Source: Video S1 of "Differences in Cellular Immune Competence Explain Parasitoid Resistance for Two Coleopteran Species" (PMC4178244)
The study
The authors compare the cellular immune defence of larvae of two closely related leaf beetles, Galerucella pusilla and G. calmariensis, which are attacked by the same parasitoid wasp, Asecodes parviclava. They combine controlled parasitism experiments with counts and imaging of the blood cells (hemocytes) in the larval hemolymph.

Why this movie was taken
While setting up methods for preparing hemocytes, the authors wanted to characterise the behaviour of one class, the granulocytes, described as round cells with a rough surface and large vesicles in the cytoplasm. Hemolymph from Galerucella larvae was mixed with PBS, prepared as hanging drops and recorded at 120 frames per second. It is a single view by transmitted light; no stain or fluorescent marker is mentioned. The caption does not say which of the two species is shown or whether the larva was infested. No clock or scale bar is visible in the frames checked, and whether every recorded frame is kept in the file is not stated.

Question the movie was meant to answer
How do granulocytes behave once the hemolymph is outside the larva, and on what time scale?

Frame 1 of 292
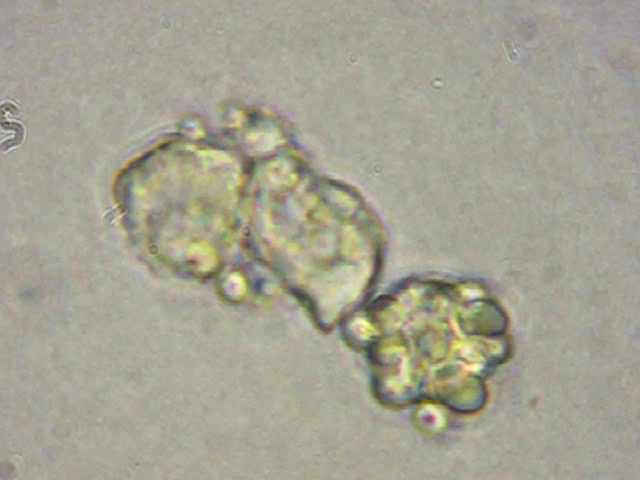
Granulocytes are circulating immune cells of the beetle larva, and here they have been taken out of the body in a drop of hemolymph and PBS. In other insects, granulocytes adhere to foreign surfaces, phagocytose, and release granule contents that help clot hemolymph and start capsules around intruders such as wasp eggs. Bleeding, dilution and contact with air or glass can all trigger such responses, so the movie tests how stable these cells are once outside the larva, and how fast they change.

Three hemocytes touch in a chain. The lobed one best fits the granulocyte description: large, smooth-walled vesicles fill its cytoplasm and push its margin into rounded bulges. Its neighbours have finer-grained cytoplasm and smoother outlines, and the middle one tapers to a point beside it; they may be another class, or granulocytes in another state, and the contacts could be adhesion or chance settling. Small refractile spheres sit on the edges of the lobed cell and the end cell, probably blebs or expelled vesicles. The lobed cell still has a sharp, continuous boundary, so it looks intact, but one frame cannot tell whether its bulges are its normal form or early activation, osmotic stress or blebbing.

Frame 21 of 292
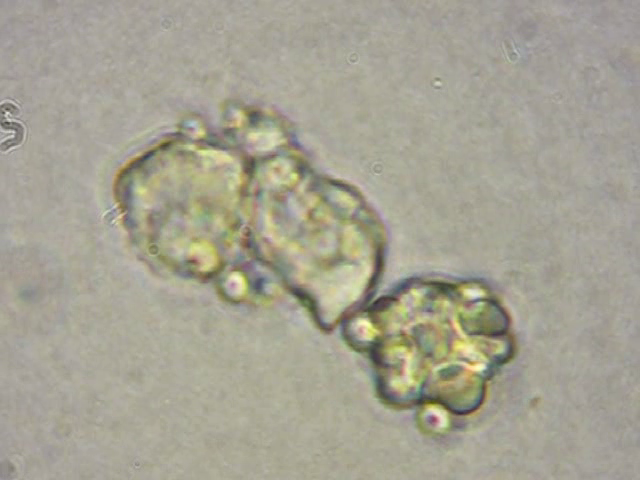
The granulocyte is already rearranging its contents while its two neighbours hold their shape, so the activity belongs to this cell and not to drift of the whole drop. Two compartments in its lower half change most. The large lower vesicle at first looked divided, with a bulge at the cell margin, and now reads as one broad, rounded compartment with a sharp inner rim. The lobe beside it, on the side facing the middle cell, draws its margin in slightly. Both changes build gradually, with no sudden rupture. The vesicle could be swelling, fusing with a smaller one beside it, or being turned into view by movement of the surrounding cytoplasm; a single focal plane cannot separate these, but movement of two adjacent lobes together favours a shared displacement over one vesicle acting alone.

The refractile sphere between them shifts slightly with the margin, so it is probably attached to the cell. The outer boundary remains continuous, with no visible release of contents. If every recorded frame is kept, this took about 0.17 seconds, quick for cytoskeletal remodelling alone, so osmotic or pressure-driven movement is plausible.

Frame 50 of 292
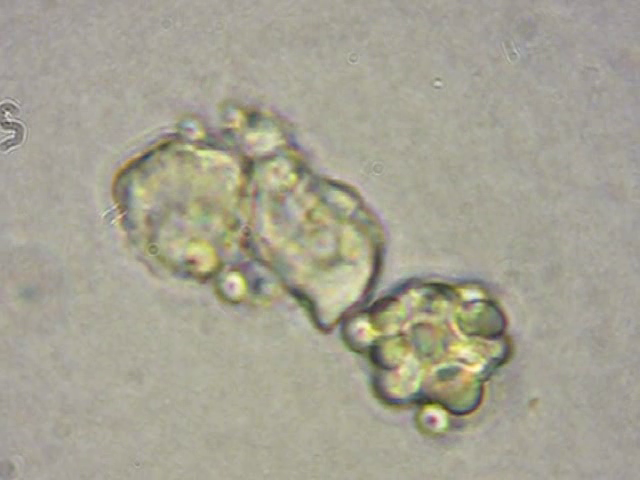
The granulocyte keeps remodelling, and the activity now involves several compartments around its edge. The large lower vesicle does not go on enlarging: its rounded inner rim flattens and loses sharpness, a dark patch stands out near that rim, and its outer bulge narrows into a more pointed lobe. Meanwhile, on the side nearer the middle cell, two rounded lobes become distinct where the contents had looked blurred together, and the vesicle at the opposite upper edge becomes rounder. These changes build gradually while both neighbours keep their outlines.

Simple one-way swelling of the lower vesicle, suggested earlier, now fits less well. More likely, cytoplasm and vesicles are being pushed around inside the cell, rolling some compartments into focus and others out, perhaps by cortical contraction or blebbing pressure. Passive osmotic deformation remains possible. The attached spheres stay in place and no vesicle visibly bursts, so there is still no sign of degranulation or lysis.

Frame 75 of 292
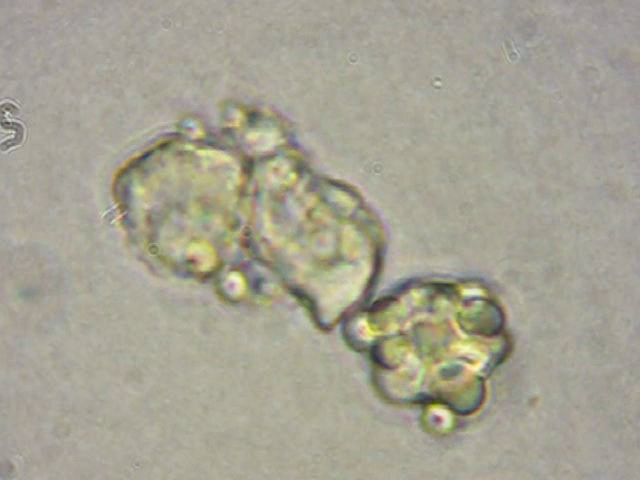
The granulocyte keeps shifting its contents gradually, and its lower half now moves relative to the side touching the middle cell. The large lower vesicle narrows as its outer lobe moves away from that contact, the neighbouring lobe becomes broader and rounder, and the dark patch between vesicle and cell centre is more compact. The central compartment looks broader and less sharply bounded, while the lobe on the far side bulges more roundly.

The lower sphere travels a short way with the margin, strengthening the idea that it is attached, whereas the sphere at the contact barely moves. Rigid rolling of the whole cell therefore fits poorly. Probably the cell is twisting or flowing internally around a partly anchored side, driven by cortical contraction or pressure, although tilt through the focal plane could contribute. The two neighbours remain unchanged, and the granulocyte's continuous boundary still gives no sign of bursting or degranulation.

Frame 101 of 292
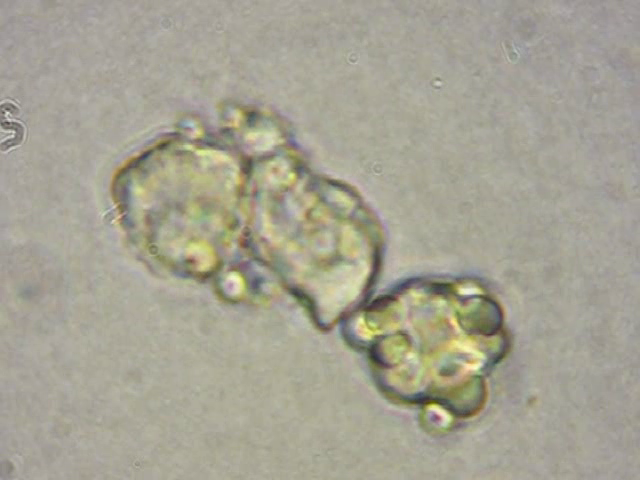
The granulocyte keeps redistributing its contents and begins to draw in the lobe that lies between the basal sphere and the middle cell. That rounded lobe recedes gradually by about 6% of the cell's radius, so the notch separating it from the lobe above becomes shallower and the margin there starts to straighten. Behind it, two vesicles facing the middle cell gain rounder outlines and dark rims. The lower vesicle on the far side of the sphere now reads as a smaller lobe at the cell edge, though its margin stays extended, and the dark patch lies apart from it in brighter cytoplasm. The central compartment broadens and its border fades further.

These changes accumulate steadily, over about 0.2 seconds if no frames were dropped. One lobe recedes while the lobe across the sphere stays out, so fluid or cytoplasm may be passing between them, but a slow tilt of the cell would also hide one lobe and sharpen the vesicle rims. The apparent shrinkage of the lower vesicle therefore need not mean lost volume. Both spheres remain attached, the neighbours hold their shape, and no vesicle visibly opens to the outside, so release of contents still lacks support.

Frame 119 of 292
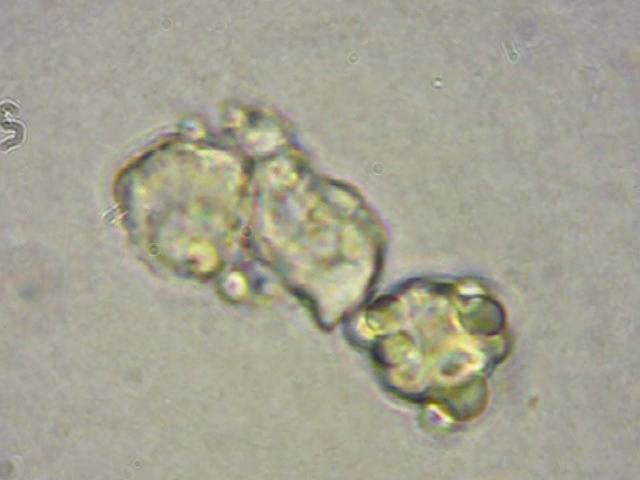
The granulocyte keeps drawing in the lobe between the basal sphere and the middle cell, until its rounded bulge has become a nearly straight margin. The margin there recedes by a further 5% or so of the cell's radius in about 0.15 seconds, if no frames were dropped. The vesicles just inside it stay in place, so the layer between them and the cell surface has thinned, and the vesicles themselves have not been lost. Across the sphere, the lower far lobe stays full and extends slightly, so the shrinkage suggested earlier has not continued.

Adjacent lobes changing in opposite directions fits movement of fluid from one part of the margin to another, but rocking of the cell about its contact would give the same pattern. Between them the dark patch becomes a rounded oval enclosed by a bright rim, so it probably is a vesicle or pocket coming into focus rather than a fold of dense cytoplasm. The basal sphere loses contrast as the far lobe presses past it, which fits a change of height better than loss of contents. The upper far vesicle largely keeps its arrangement, the neighbours are unchanged, and the boundary remains continuous, with no visible discharge.

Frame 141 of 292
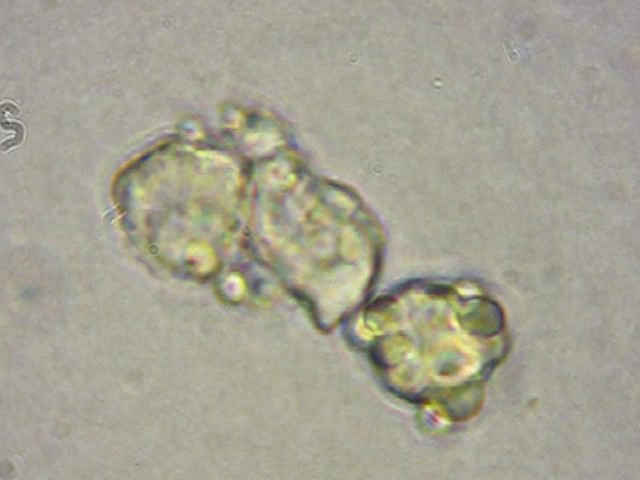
The granulocyte draws its lower lobe partly back, reversing the slight outward extension of the previous interval. The lobe narrows steadily from a full, rounded bulge to a smaller, blunter one with a softer edge. The enclosed oval pocket above it shifts slightly toward the middle cell and its rim loses definition, while the vesicle at the upper far side becomes more evenly round. The vesicles facing the middle cell hold their places, as do both neighbours.

A lobe that narrows, fills and narrows again over fractions of a second, if no frames were dropped, fits back-and-forth movement of contents better than one-way osmotic swelling. Cortical contraction squeezing fluid between compartments could do this, but rocking of the cell about its contact would look similar in one focal plane, and the softer edge suggests some movement in depth. The basal sphere stays attached and nothing visibly escapes, so the lobe's narrowing is not evidence of degranulation.

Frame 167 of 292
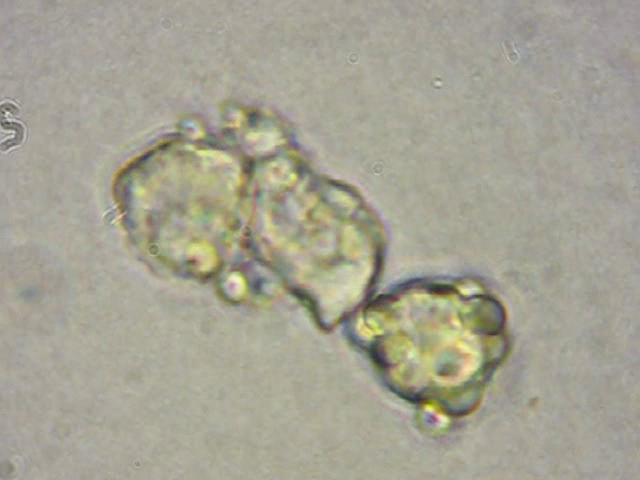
The granulocyte keeps drawing its lower lobe toward the cell body, and its outline becomes more compact. The lobe shortens gradually into a broader, flatter dome, its edge receding by about 6% of the cell's radius. Beside it, the low swelling beneath the upper far vesicle becomes more distinct as a rounded lobe, but its outer edge does not advance; it stands out because the margin below it withdraws and its own contents clear. The upper far vesicle keeps its outer edge while its inner rim becomes less complete, and the vesicles facing the middle cell hold their places.

One lobe recedes without a matching bulge elsewhere along the visible edge, so simple transfer of fluid into the neighbouring lobe is not supported here. The contents may instead be drawn into the cell body by cortical squeezing or tension, or the lobe may be turning out of the focal plane; one view cannot exclude either. The basal sphere stays put and stands out more clearly as the lobe withdraws beside it, so its earlier loss of contrast was probably overlap or focus. Both neighbours are unchanged, and no discharge is visible.

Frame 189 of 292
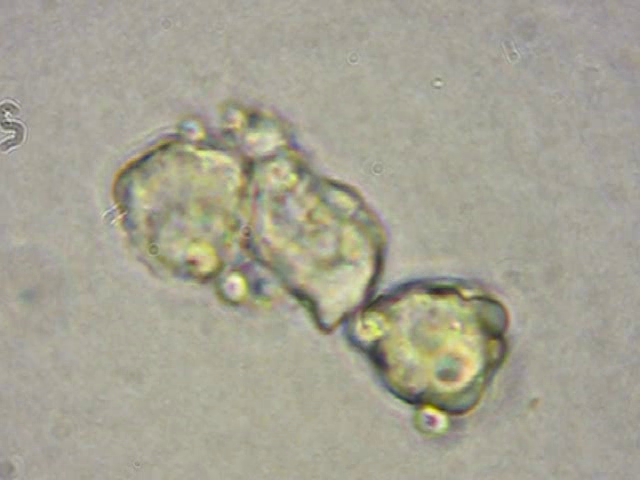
The granulocyte's remodelling now reaches the side facing the middle cell, where vesicles that had stayed put through the last intervals lose their dark rims and blend into the cytoplasm. The fading is gradual and begins early in the interval. Meanwhile, the upper far vesicle loses its inner border, leaving a crescent at the cell edge that bulges slightly farther out. The notch below it deepens, so the small lobe beneath becomes more sharply outlined, and a faint round compartment emerges near the cell centre. The oval pocket remains distinct.

Vesicles fading on one side while lobes sharpen at the opposite edge fits contents turning or flowing through the focal plane, so fading need not mean fusion or emptying. Whole-cell rotation remains possible, but the nearly stationary basal sphere and contact argue against a large turn. Cortical squeezing probably contributes, though it cannot be seen directly. The neighbours hold their shape, and the granulocyte's continuous boundary shows no discharge.

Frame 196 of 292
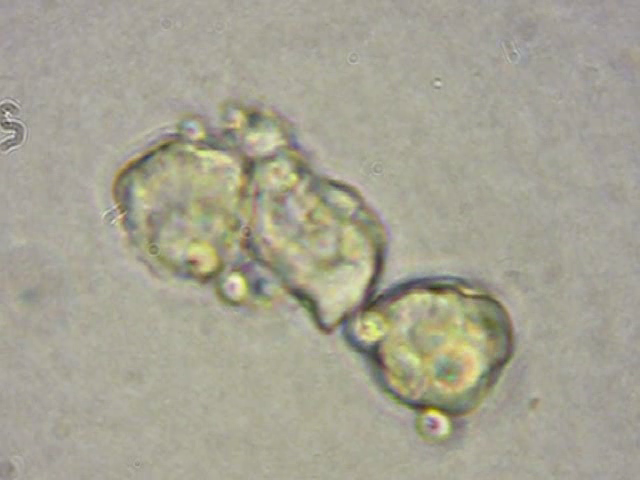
The granulocyte abruptly swells in outline, the fastest change so far. Its margin moves outward on every measurable side over about 0.06 seconds, if no frames were dropped: by 5% of the radius or more on the far side and on the side facing the middle cell, and by 1 to 2% along the top. On the far side the two separate lobes become one smooth bulge. A notch divides them through most of the interval, then fills within about two frames, leaving a continuous pale rim outside the granular cytoplasm. Inside, a rounded compartment near the side facing the middle cell becomes clearer more gradually.

Such a sudden, all-round step fits poorly with the slow turning through focus favoured for the earlier changes. Squeezing by the cortex alone should push some parts out and pull others in, so general expansion points more toward water entry, although flattening of the cell could also widen its outline in one focal plane. The notch could have filled when an attachment pinning the membrane gave way, or when adjoining fluid-filled compartments fused; some of these lobes may therefore be blebs rather than vesicles. The basal sphere is carried slightly outward, both neighbours are unchanged, and the intact boundary shows no discharge.

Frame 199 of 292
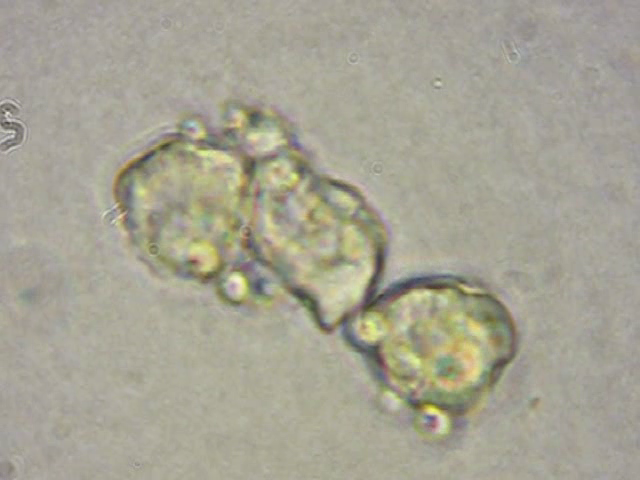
The granulocyte abruptly produces a small, pale sphere at its lower margin beside the basal sphere, on the side facing the middle cell, the first visible sign that material may be leaving the cell body. A faint swelling appears there within one frame and becomes a distinct sphere over the next two, about 0.025 seconds in all if none were dropped. It could be a bleb, where membrane lifts off the cortex and fluid fills it, or a vesicle being expelled whole. Its sudden growth at one fixed spot makes slow rotation into view less likely. The sphere still touches the cell, so release is not shown.

The merged far bulge stays in one piece and pushes outward by a further 3% or so of the cell's radius. A notch now sharpens at its lower end, where it meets the lower lobe, well below the notch that closed before; the two upper lobes have therefore not separated again, which supports lasting fusion or release of whatever divided them. Meanwhile, the lower lobe's dark edge fades beside the basal sphere. Continued outward movement with a bleb appearing elsewhere fits rising internal pressure, from osmotic uptake or contraction. The large internal compartments keep their places, the neighbours are unchanged, and the granulocyte does not collapse, which argues against lysis.

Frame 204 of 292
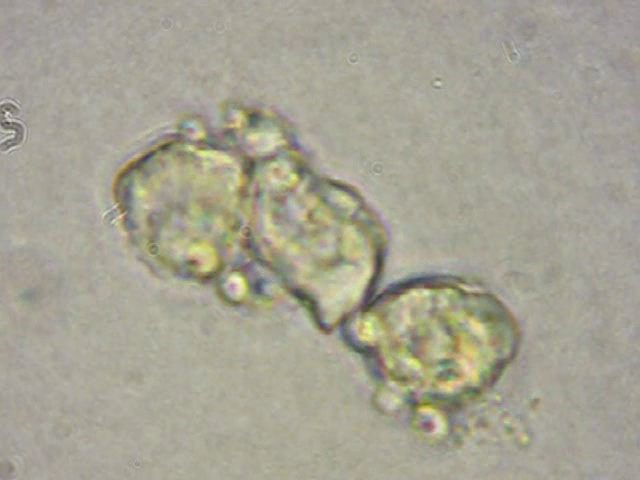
The granulocyte now discharges particulate contents into the drop, the first clear release in this movie. Grains appear outside its lower far margin, beside the basal sphere, within one frame, about 8 milliseconds if none were dropped. They then spread outward more slowly, while the smooth lower lobe behind them shrinks to an uneven edge. That sequence suggests a pressurised vesicle or bleb opened to the outside and ejected its contents, which then slowed in the fluid. The rest of the cell does not deflate: its far, upper and middle-cell sides still creep outward by 1 to 3%, so one opening has not yet relieved the swelling.

Regulated degranulation would fit a cell whose granules help clot hemolymph in other insects. Galerucella granulocytes are also reported to share their mode of secretion with Drosophila crystal cells [PMC7211424], which release a melanizing enzyme by rupturing [PMC7023112], so bursting could itself be the secretory act. Accidental osmotic or mechanical rupture of a compartment would look the same, and the grains' chemistry is unknown. The enclosed oval pocket persists though less sharply defined, so the discharge is local rather than whole-cell lysis. The pale sphere grows slightly and remains attached, so it is not the source of the cloud. Both neighbours are unchanged.

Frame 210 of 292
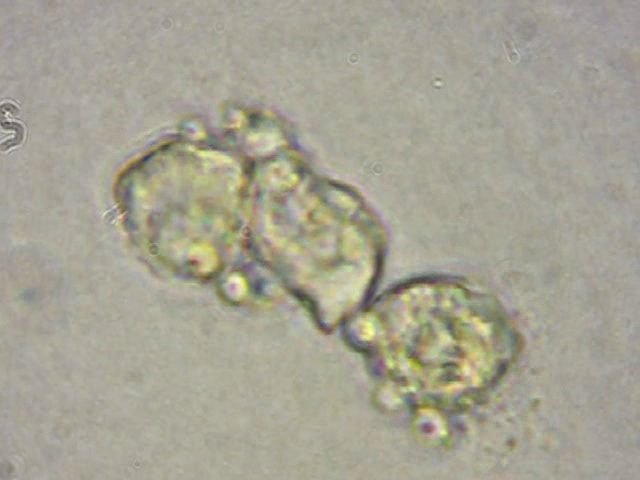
The granulocyte now appears to discharge at a second place, its far bulge, while the first cloud of grains spreads and thins beside the basal sphere. A few specks appear just outside the bulge about two frames into the interval, and more follow along that margin over the rest of it, about 0.05 seconds in all if none were dropped. The bulge's smooth outline meanwhile draws out into a small point, possibly where membrane is opening or being pulled outward. Some specks could instead have drifted around from the first cloud, but their appearance close to the changing margin favours a new, smaller leak.

Successive release from separate compartments fits either compound degranulation or serial osmotic rupture. Inside, the oval pocket breaks up into irregular dark patches, so internal compartments are probably collapsing or mixing too. The bulge stays mostly full and most of the cell outline persists, so whole-cell lysis is still not shown. The pale sphere stays attached, and both neighbours remain unchanged, so the response is still confined to this cell.

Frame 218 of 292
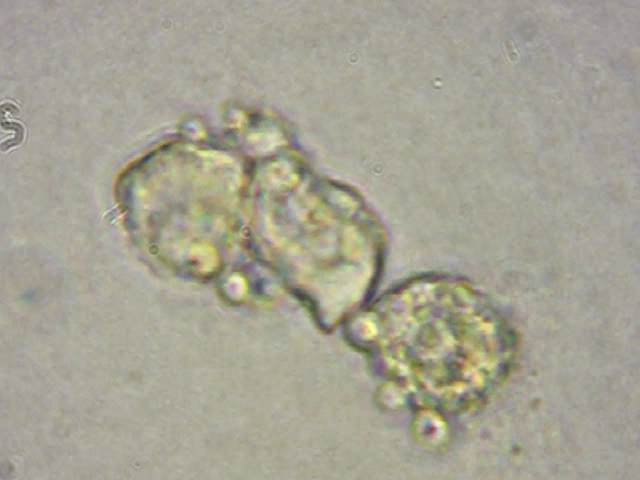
The granulocyte's far bulge now subsides, which supports the second leak suggested earlier. Its point blunts gradually and the clear space beneath the membrane narrows until coarse, granular cytoplasm reaches an uneven, beaded edge, over about 0.07 seconds if no frames were dropped. The bulge has probably lost fluid to the drop, although cytoplasm flowing into it would contribute to the same look.

The interior keeps breaking up into small grains and short dark patches, with few of the large smooth-walled vesicles still recognisable, while a small rounded compartment near the centre persists. The cell thus looks rougher but hardly smaller, so the loss comes from peripheral compartments and not from general collapse. Serial degranulation and osmotic rupture remain equally possible.

Outside, the grains thin out and few new ones appear, so ejection is slowing and the earlier material is dispersing or leaving focus. The pale sphere stays attached with a clearer rim, and both neighbours remain unchanged.

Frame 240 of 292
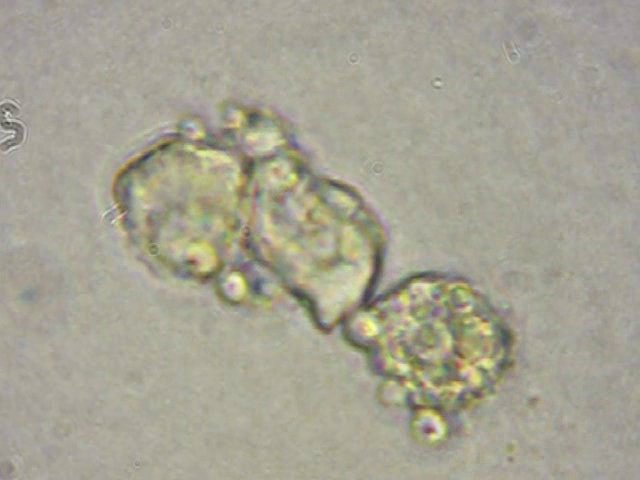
The granulocyte deflates after its discharge and begins to settle. Its far margin, the side that leaked, draws in by about 6% of the cell's radius and becomes more even, and the side facing the middle cell recedes by 2 to 3%, while the top keeps its position. This takes about 0.18 seconds if no frames were dropped, far slower than the bursts. A margin that retreats after leaking probably reflects fluid lost from the compartments beneath it, or the cortex closing around a smaller volume. Ejection has nearly stopped: grains outside the cell thin out, and single specks still drift beyond the basal sphere and the far margin.

Inside the coarsely granular cell, the central rounded compartment gains a clearer rim and stays in place, with small round vesicles around it and a second, broader rounded compartment becoming visible on its far side. The central one could be the nucleus, unmasked as the large vesicles emptied, or a surviving vesicle; without a stain this is a guess. The cell keeps most of its area and its attached spheres, which favours loss from selected compartments over full lysis, but does not show that it is still viable. Both neighbours remain unchanged.

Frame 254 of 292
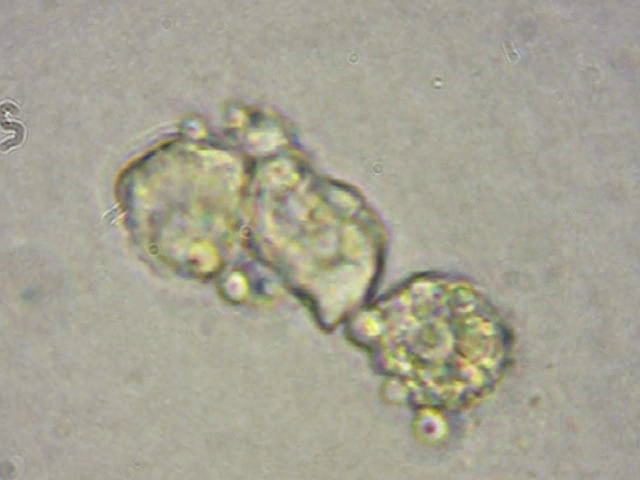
The granulocyte comes close to rest: over about 0.12 seconds, if no frames were dropped, it shows no new discharge, and its interior changes at roughly half the pace it had before the discharge, though still more than in either neighbour. The far margin creeps in by another 1% or so, so a little settling continues. Its coarse granular interior, central rounded compartment and attached spheres all persist, and only a few specks linger in the fluid beyond its far side. The restlessness has thus largely subsided after the release. That fits a pressure that built up in peripheral compartments and was relieved when they opened, whether it came from osmotic water uptake or cortical squeezing. A cell that has lost its ability to contract would look equally still, so quiet does not show recovery or survival.

The middle cell keeps its pointed tip and internal pattern, and the end cell is also unchanged, so the released material has caused no visible response in either neighbour on this short time scale.

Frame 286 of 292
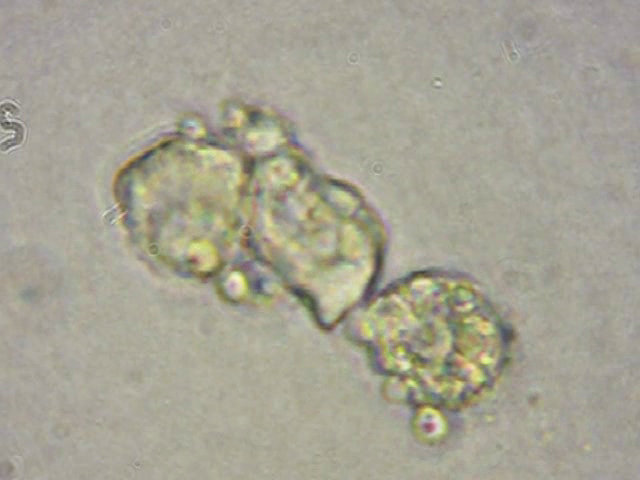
The granulocyte, after a quiet spell, abruptly loses the refractile sphere on the side facing the middle cell. The cell stays almost still for about 0.22 seconds. Then, within five frames or about 0.04 seconds if none were dropped, the sphere's bright centre and dark rim give way to a small, pale lobe, while a rounded, clearer area appears in the cytoplasm just inside it.

That speed and paired change suggest the sphere was a fluid-filled bleb or vesicle that burst or merged with a compartment beside it. No cloud of grains appears here, so inward fusion or release of clear fluid are both possible; a sudden local shift in focus is less likely because the basal sphere and the middle cell's tip stay sharp. The cell thus keeps losing peripheral compartments one at a time, which fits serial degranulation or continuing osmotic failure. The neighbours remain unchanged.

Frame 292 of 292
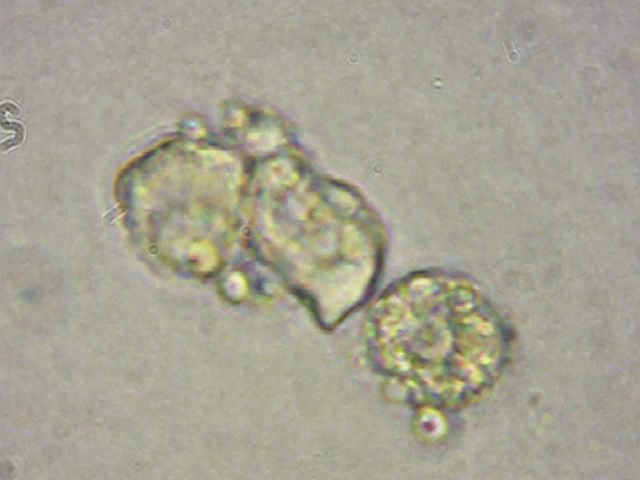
The granulocyte empties another compartment where it faces the middle cell, completing the event that began when the sphere there vanished. The small pale lobe shrinks and is gone within about four frames, roughly 0.03 seconds if none were dropped. The clear area just inside breaks into coarse grains, and a few faint specks appear just outside the now even margin. The shared timing suggests the lobe and inner compartment were connected and opened to the outside, so outward release now fits better than the purely inward fusion I had left open. The specks are far fewer than in the first discharge, so the contents were probably mostly fluid.

The central compartment, pale lower sphere and basal sphere persist, as does most of the cell outline, so the movie ends without showing whole-cell lysis. Neither neighbour responds. This granulocyte thus loses peripheral compartments in separate bursts, each lasting hundredths of a second, within under a second overall; whether this is regulated degranulation or osmotic rupture remains unresolved.

